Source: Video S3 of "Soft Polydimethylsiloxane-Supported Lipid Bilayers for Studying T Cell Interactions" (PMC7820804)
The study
The authors attach fluid lipid bilayers to soft PDMS gels, as model antigen-presenting surfaces closer in stiffness to real cells than glass, and compare how T cells contact and signal on soft and stiff supports.

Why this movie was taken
It is the soft (4 kPa) case; a companion movie uses glass. Jurkat T cells expressing signalling-disabled rCD48 settle at 37°C on a bilayer presenting its partner, the small adhesion protein rCD2, with no T cell receptor ligand. Left panel: overlay of bilayer rCD2 (Alexa 647, blue) and CD45, a large surface phosphatase on the T cells, labelled with Gap8.3 Fab (Alexa 488, red). Right: three rows, each with rCD2 (blue) beside Fluo-4 (grey, brighter when calcium rises). The rows are probably separate cells, and the left and right panels probably separate recordings; this is not stated. The printed clock runs 0 to 249 s, about 1 s per frame. Scale bars 5 µm.

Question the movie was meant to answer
On a soft bilayer, how do rCD2 and CD45 distribute under the T cells over time, and does the calcium signal change?

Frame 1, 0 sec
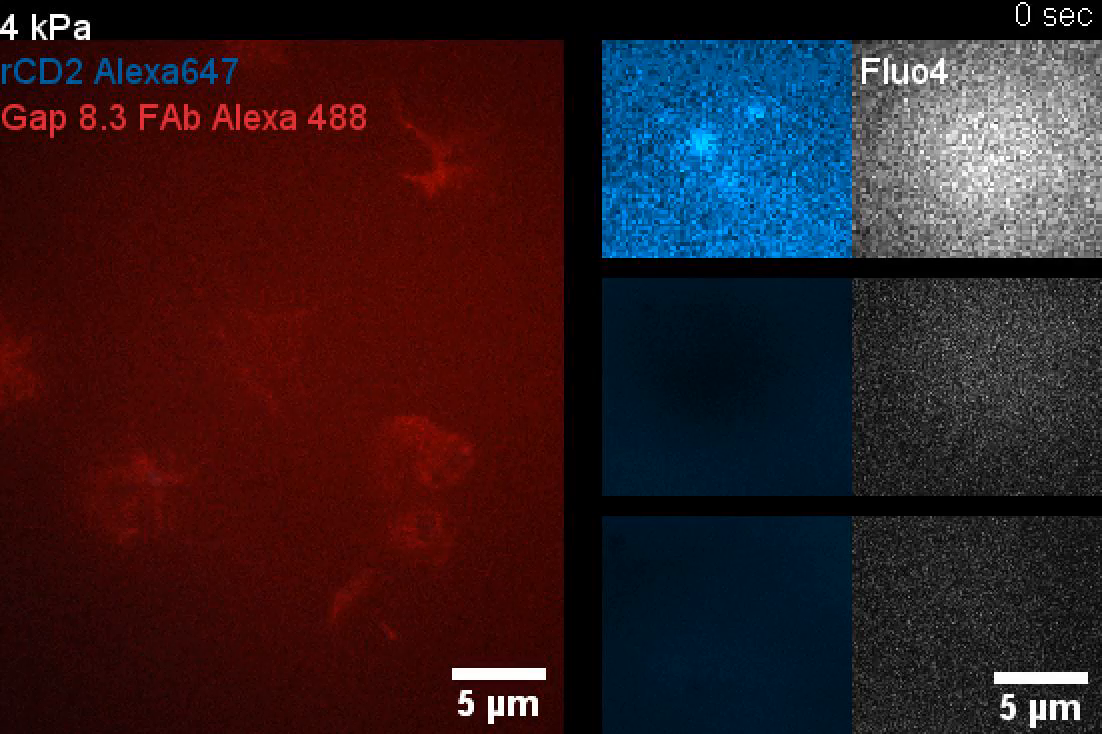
Jurkat T cells are already in contact with a fluid bilayer when the movie opens; how long ago they landed cannot be told. Mobile rCD2 diffuses in that bilayer and should collect wherever it binds rCD48 on a cell, pulling the two membranes to roughly 15 nm apart. CD45 has a taller extracellular domain, so such a gap should squeeze it out. CD45 normally strips phosphates from T cell receptors that the kinase Lck has phosphorylated. In the kinetic segregation model, its loss from close contacts can tip receptors into signalling even without ligand, and calcium then rises. The experiment asks whether this happens on a gel about as soft as a cell.

Several cells press CD45-bearing membrane near the bilayer as ragged, sometimes ring-like or branched patches, probably ruffles and protrusions probing the surface. One patch carries a faint trace of rCD2, but even the free bilayer rCD2 is almost black in this panel, so weak rCD2 here does not mean weak adhesion. In the top row, small rCD2 spots suggest nascent adhesions beneath a cell with diffuse Fluo-4. The middle row has a broad, blurred rCD2-poor zone, perhaps shading or gel indentation by a cell rather than exclusion; the bottom row is nearly uniform. Fluo-4 is dim in both, but the rows appear differently scaled, so only changes within each row will report calcium.

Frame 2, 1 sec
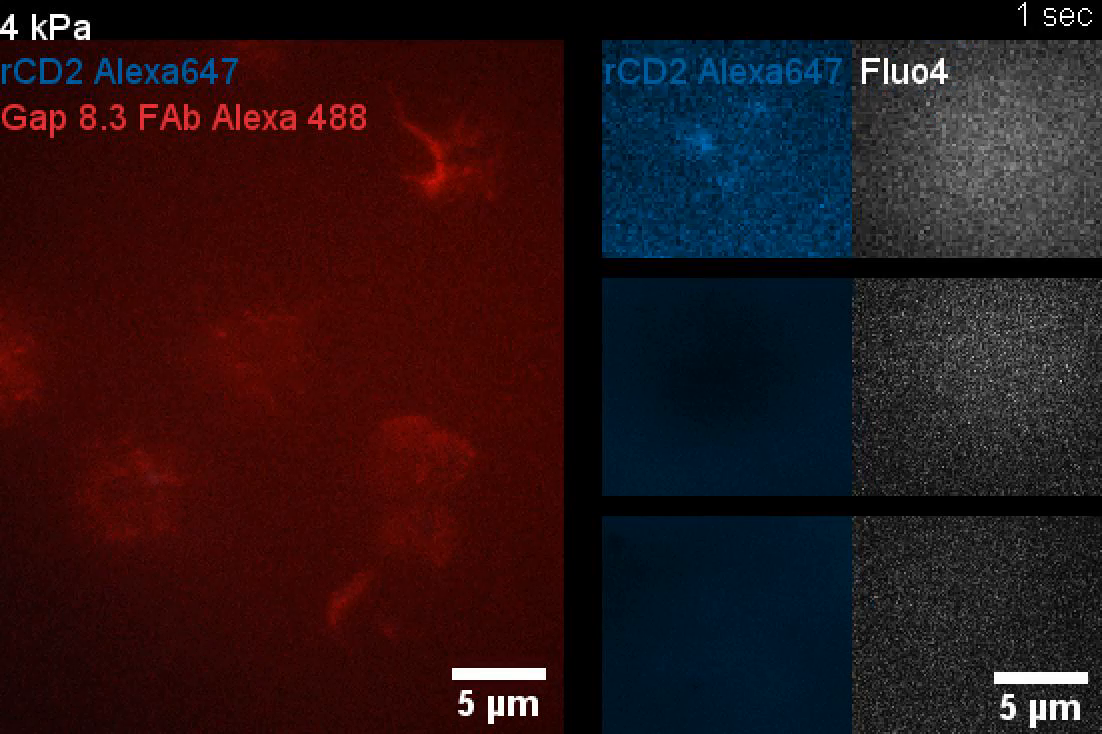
The T cells are still probing the bilayer, remodelling their undersides. CD45 marks membrane that has come near the surface. It brightens along a branched ridge on the uppermost cell and becomes clearer beneath the central one, while the paired patches at lower right lose some of their ring-like look. Actin-driven ruffles meeting and leaving the surface would explain this better than CD45 being made or lost. Changes this large are quick for one second, so if the left panel is a separate recording its true interval may be longer.

Whether these cells already hold rCD2 adhesions cannot be judged, because rCD2 in this panel is still displayed near black, in the free bilayer as well as under the cells. In the top row the main rCD2 spot holds its position, as a small bound contact would. That row's rCD2 and Fluo-4 dim together across the whole field, most likely from display rescaling, so this is not a calcium fall. The other rows show no clear rise.

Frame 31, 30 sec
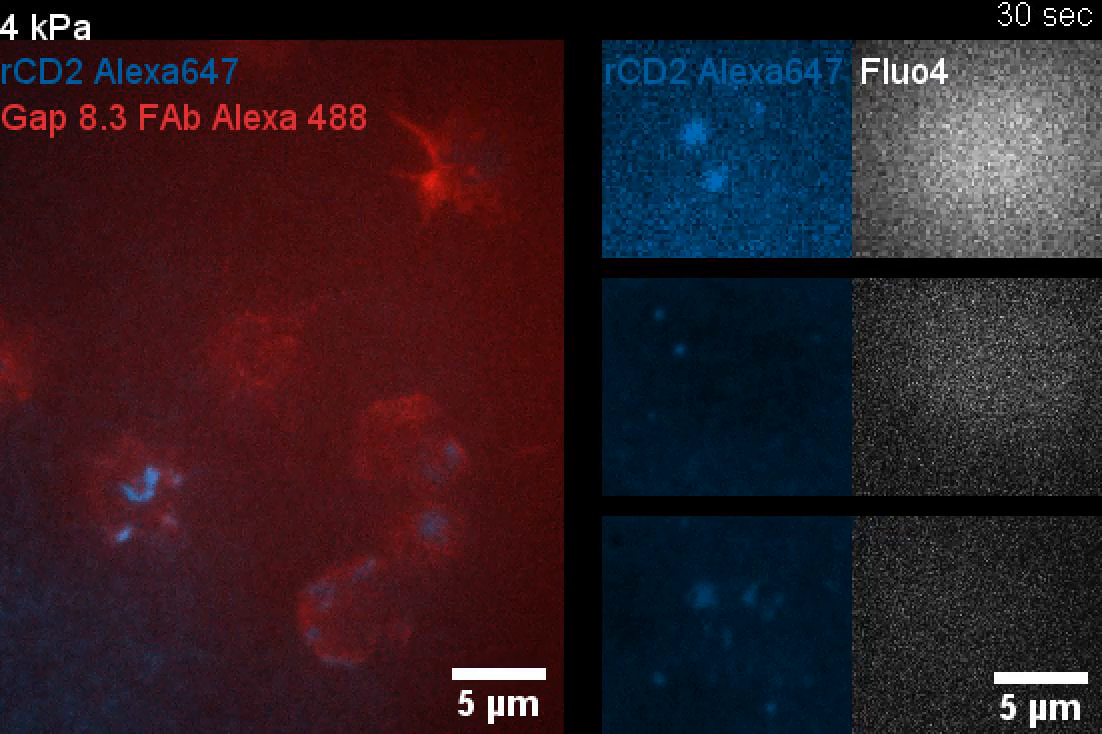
The T cells are now seen to adhere: bilayer rCD2 trapped by rCD48 forms micrometre-scale contacts under several cells. When these formed is hidden. In the left panel rCD2 comes on at 9 s in a single frame, in the free bilayer and under every adherent cell at once, so this is a display or illumination change and the contacts may be older; the middle and bottom rows come into focus at about 10 to 14 s. Growth afterwards is real. Beneath the lower-left cell, separate spots link into a curved cluster, probably as neighbouring close contacts widen and fuse. CD45 under that cluster starts about equal to the membrane beside it and falls to roughly 0.6 of it by 30 s, as early exclusion should look. The lowest cell spreads from a ridge into a broad contact with a CD45-rich rim, and the uppermost cell gains a faint rCD2 patch beside its ridge.

In the top row a second rCD2 contact strengthens, and Fluo-4 rises in two steps while background rCD2 stays steady: a small pulse peaking near 19 s, then a climb from about 24 s. This is probably calcium release, delayed by the steps from Lck through PLCγ1 to IP3, although the cell settling closer could contribute. The other rows gain rCD2 spots without a sustained Fluo-4 rise.

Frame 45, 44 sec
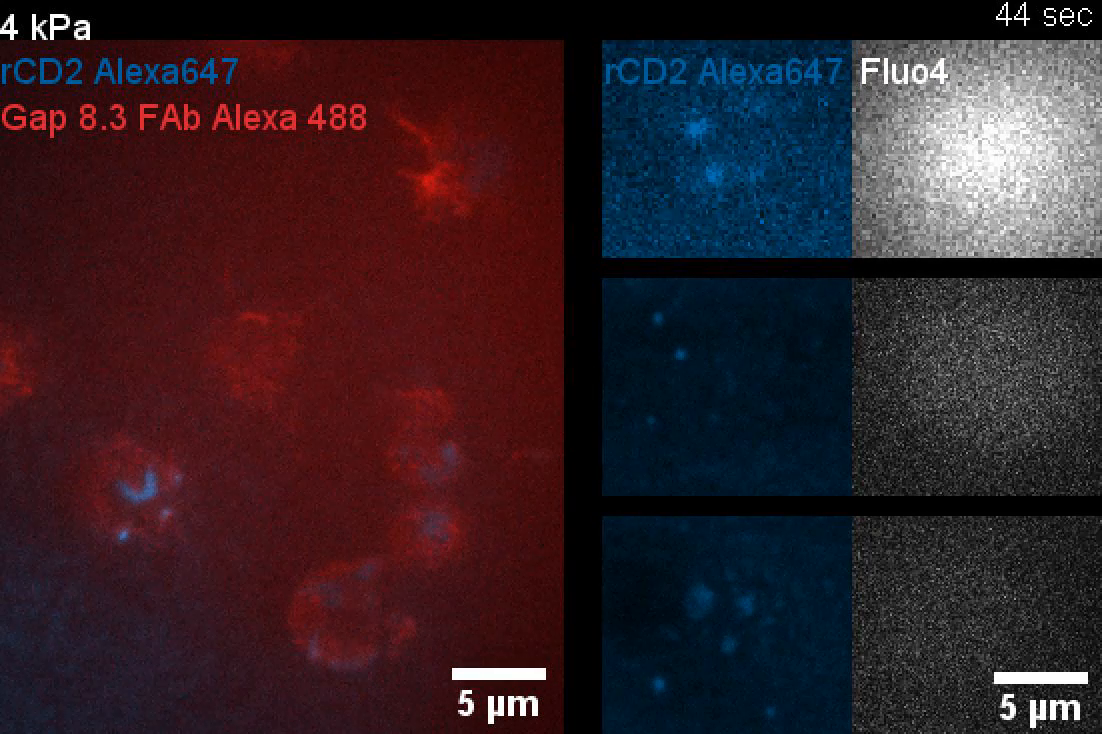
The top-row T cell is now in a sustained calcium rise. Its Fluo-4 signal climbs steadily from 30 to 44 s, until the cell centre is close to display white, which may hide further increase. Its two rCD2 contacts stay put and do not grow, so calcium is no longer tracking adhesion size. That fits a pathway amplifying itself after triggering, probably IP3-driven store release followed by entry through Orai1 channels. Without a T cell receptor ligand, and with rCD48 unable to signal, CD45 exclusion is a plausible trigger, but spontaneous Jurkat calcium activity is possible too.

The bottom-row cell resolves its diffuse rCD2 into more distinct spots, while the middle-row cell keeps only small ones. Fluo-4 rises in neither, so contact formation alone has not yet been enough.

Under the lower-left cell, the curved rCD2 cluster holds its shape within CD45-bearing membrane. A neighbour on the right withdraws part of its CD45 footprint yet keeps its rCD2-rich patch, as if adhesion anchors that side while unbound membrane retracts.

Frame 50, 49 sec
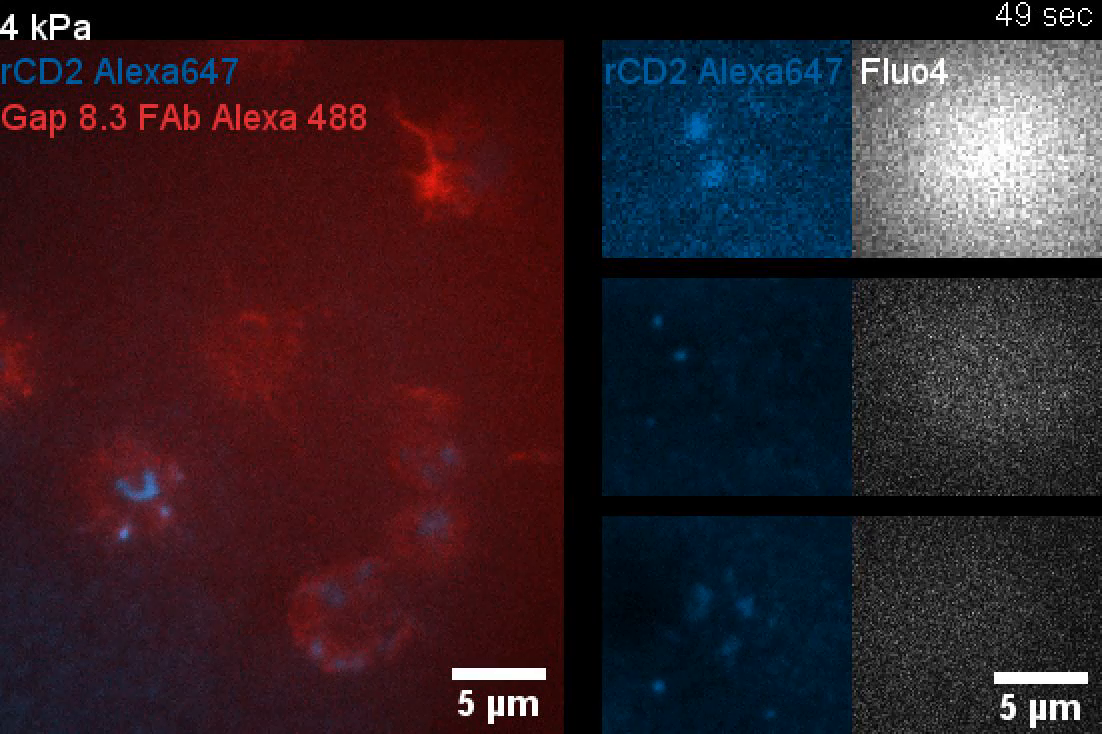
The T cells are mostly maintaining the adhesions they have, while their unbound membrane keeps moving. Under the lower-left cell, the curved rCD2 cluster and its satellite spots persist within a CD45-bearing footprint, as expected if binding continually recaptures mobile rCD2. The uppermost cell's CD45-rich ridge narrows into a more continuous strand leading to a compact bright foot, probably through actin-driven membrane remodelling. Beside the strand, on the side where CD45 is weaker, it keeps a faint, diffuse rCD2 patch. Free rCD2 is also dim in that part of the field, so this adhesion may be larger than it looks; the ridge itself carries little rCD2, so membrane near the surface is not necessarily bound.

The top-row cell stays in its high-calcium state, with Fluo-4 level at its highest so far. Sustained store release and calcium entry would fit, though they cannot be separated here. Its rCD2 spots vary in brightness without steady growth. The other two rows keep their small contacts without a clear calcium rise, so persistent adhesion alone is still not enough over this interval.

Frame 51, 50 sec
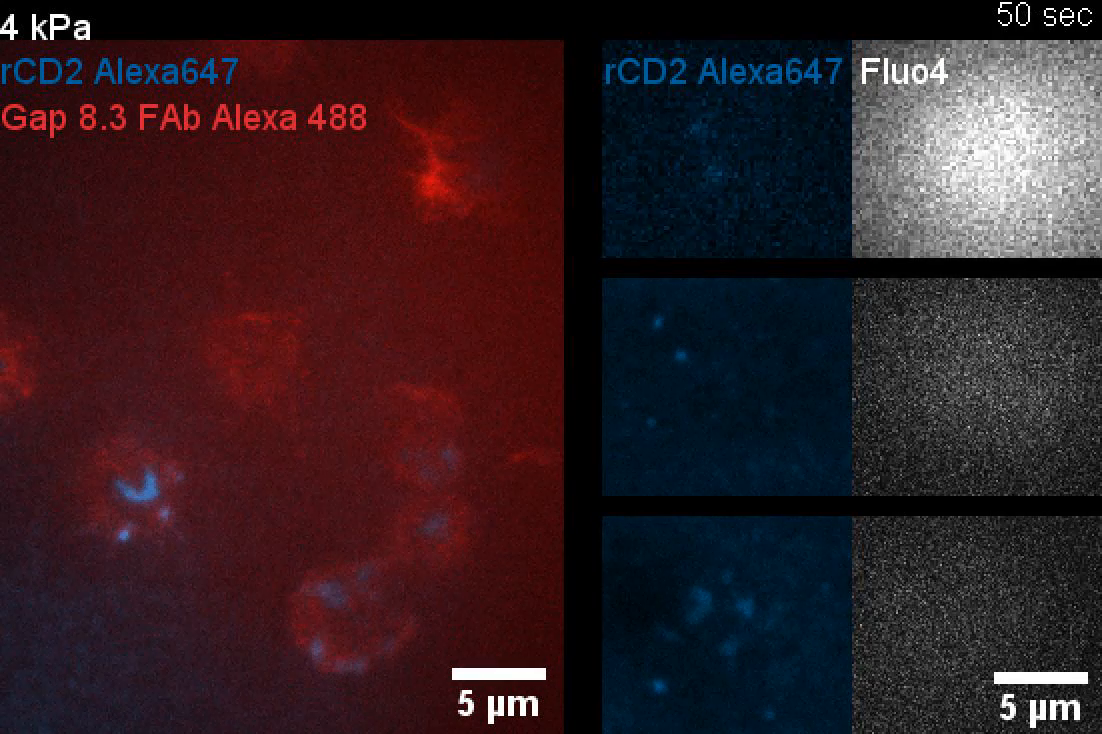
The top-row T cell keeps its calcium high, with Fluo-4 essentially unchanged, even though rCD2 dims abruptly across that cell's whole field. Bound clusters and free bilayer rCD2 fade together while the two main spots stay in place. Adhesion failure would instead release rCD2 locally to diffuse away, so this is most likely an illumination or display change. The faint third spot is now lost in noise, and its fate cannot be judged.

The other T cells hold their contacts. In the bottom row, one rCD2 patch looks more hollow or curved, perhaps from local rearrangement of bound pairs, though a focus shift could do the same. Fluo-4 shows no clear rise there or in the middle row.

Under the lower-left cell, the curved rCD2 cluster opens slightly while its satellites persist. CD45-bearing membrane shifts more: the uppermost cell's strand frays into finer branches, and the upper of the paired cells regains a broader CD45 arc around its rCD2. Its earlier withdrawal was therefore reversible, consistent with continued ruffling around anchored adhesions.

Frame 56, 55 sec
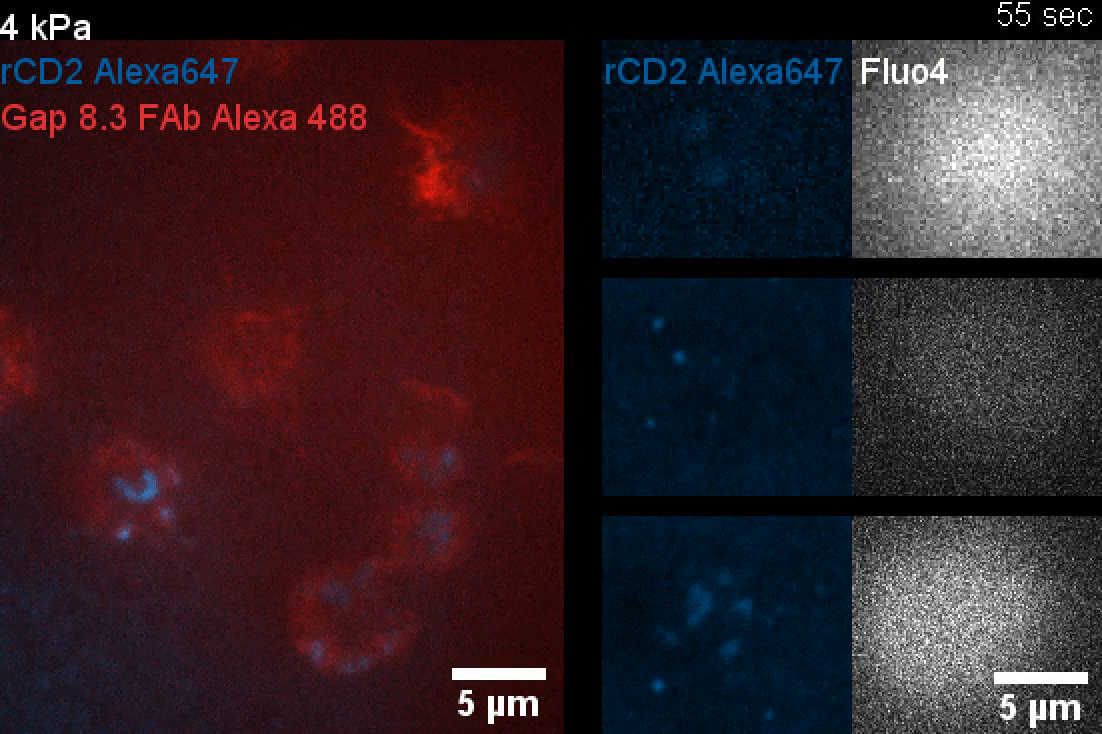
The bottom-row T cell switches on calcium signalling. Its Fluo-4 creeps up over the last few seconds, then more than doubles across the cell in one second at 55 s. A change in excitation is unlikely: the bottom and middle rows flicker together frame by frame, so they probably share one recording, yet the middle row shows no step. A skipped interval is also unlikely, because the rCD2 pattern changes no more here than between other frames. A regenerative burst of IP3-driven store release would fit. The earlier lack of response was therefore a delay: contacts had existed for over 40 s, and no large new adhesion precedes the jump. The middle-row cell stays low, and the top-row cell is still high but has begun to slip from its maximum.

Elsewhere, the upper paired cell again reduces its CD45 arc to a strand while keeping its rCD2 spots. Under the lower-left cell, CD45 in the rCD2 core has fallen to about a quarter of that in adjoining membrane, so segregation has sharpened as the contact matured. The faint rCD2 patch beside the uppermost cell's CD45-rich foot has become clearer.

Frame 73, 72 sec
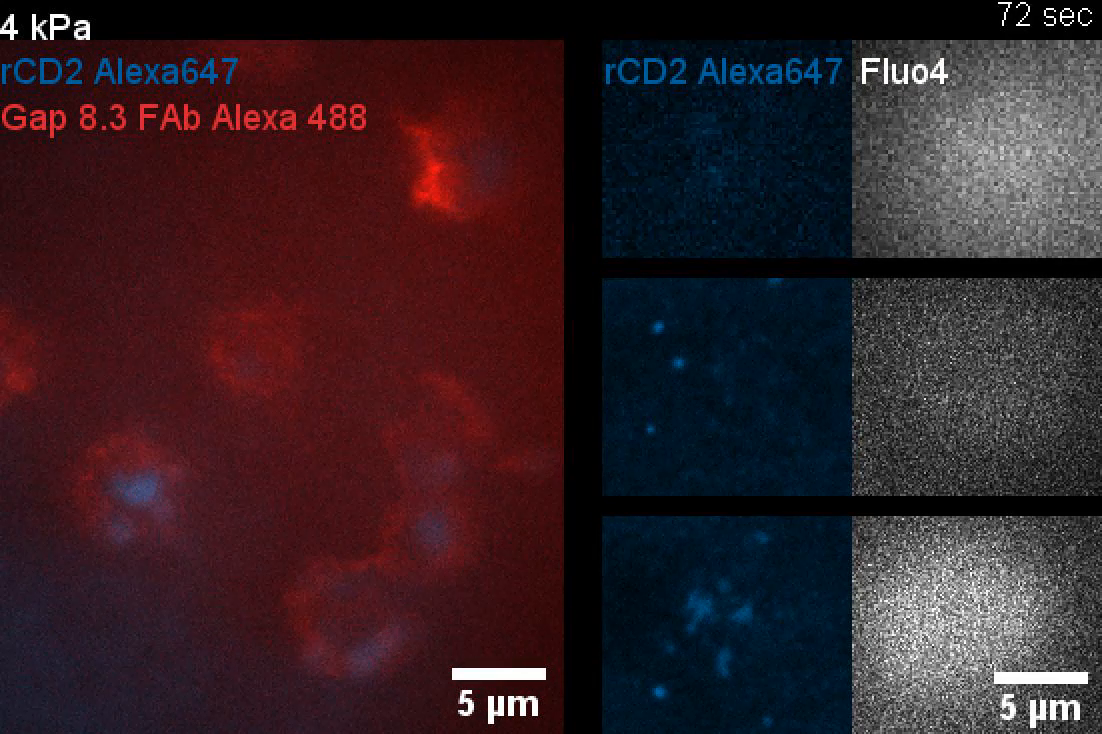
The two responding T cells now diverge. The bottom-row cell keeps its Fluo-4 high from 55 to 72 s, apart from a brief dip at about 60 to 62 s, so its rise was no single-frame flash but a sustained calcium response. Its rCD2 contacts rearrange and look fuller, while staying in place. The top-row cell has passed its peak: its Fluo-4 has declined gradually since about 50 s, losing well over half of its rise by 72 s. Pumping by SERCA and PMCA may now outpace release and entry, but bleaching or defocus could also contribute, and its rCD2 is too faint to tell whether adhesion changed. The middle-row cell brightens only slightly, most at one edge of its field, which looks like light from a neighbouring responding cell rather than its own response.

CD45-bearing membrane keeps remodelling: the uppermost cell's branches thicken into a band beside its rCD2 patch, consistent with segregation, and the upper paired cell extends a broader arc. The lower-left cell's curved cluster stays recognisable to 69 s. Its filled-in look at 72 s is probably defocus rather than fusion, because rCD2 blurs under neighbouring cells too.

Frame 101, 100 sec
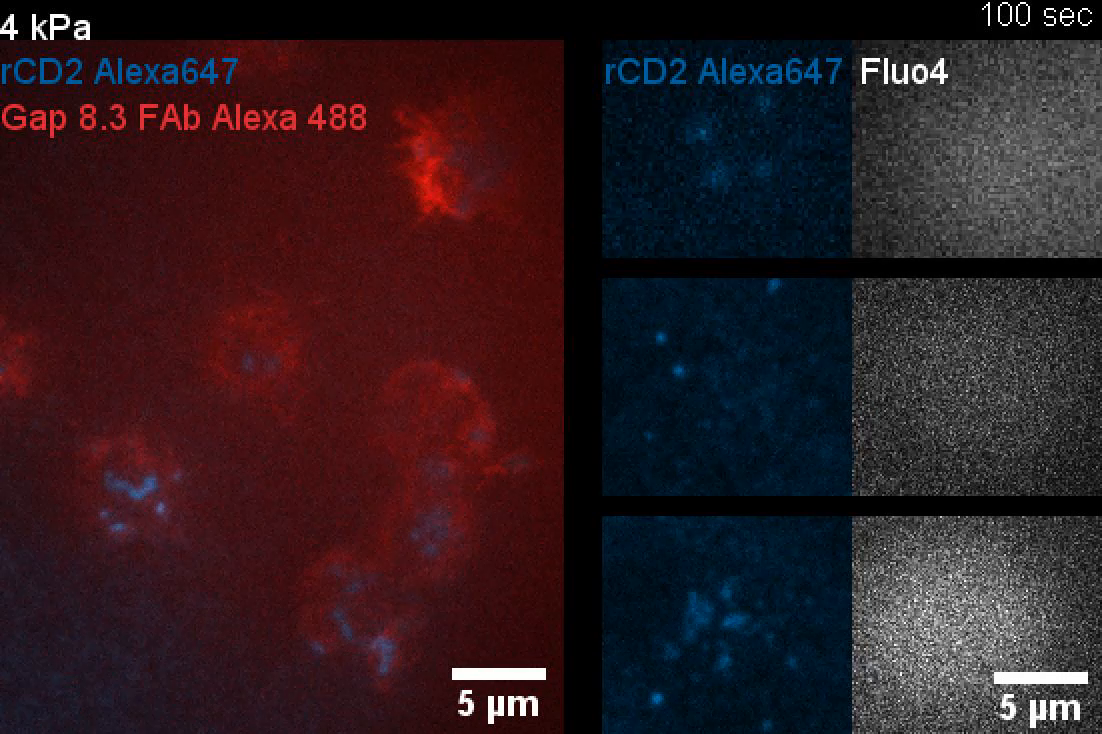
The T cells consolidate their adhesions while calcium subsides in the two responders. The top-row cell's Fluo-4 falls gradually throughout the interval, back to about its starting level, yet faint rCD2 spots return, with about four visible by 100 s. Loss of adhesion is therefore an unlikely cause. Calcium clearance outpacing release and entry still fits, with bleaching a possible contributor. The bottom-row cell holds its plateau to about 90 s and then starts down, losing roughly a quarter of its rise by 100 s while its contacts, if anything, enlarge. The middle-row cell remains low, and its lowermost rCD2 spot weakens, so its adhesion stays small.

The lower-left cell's curved cluster is sharp again by 77 s, confirming that its filled-in look was defocus. Under the lowest cell, diffuse rCD2 resolves into branched contacts bordered by CD45. Refocusing explains part of this, but their continued rearrangement through 100 s suggests real remodelling. The upper paired cell spreads from an arc into a rounded CD45 footprint with small rCD2 spots near its edge, probably new close contacts formed as it spreads. The central cell gains two small rCD2 spots under a footprint where CD45 is still nearly even. The uppermost cell sends out spiky CD45-rich protrusions on one side while its dim rCD2 patch persists on the other.

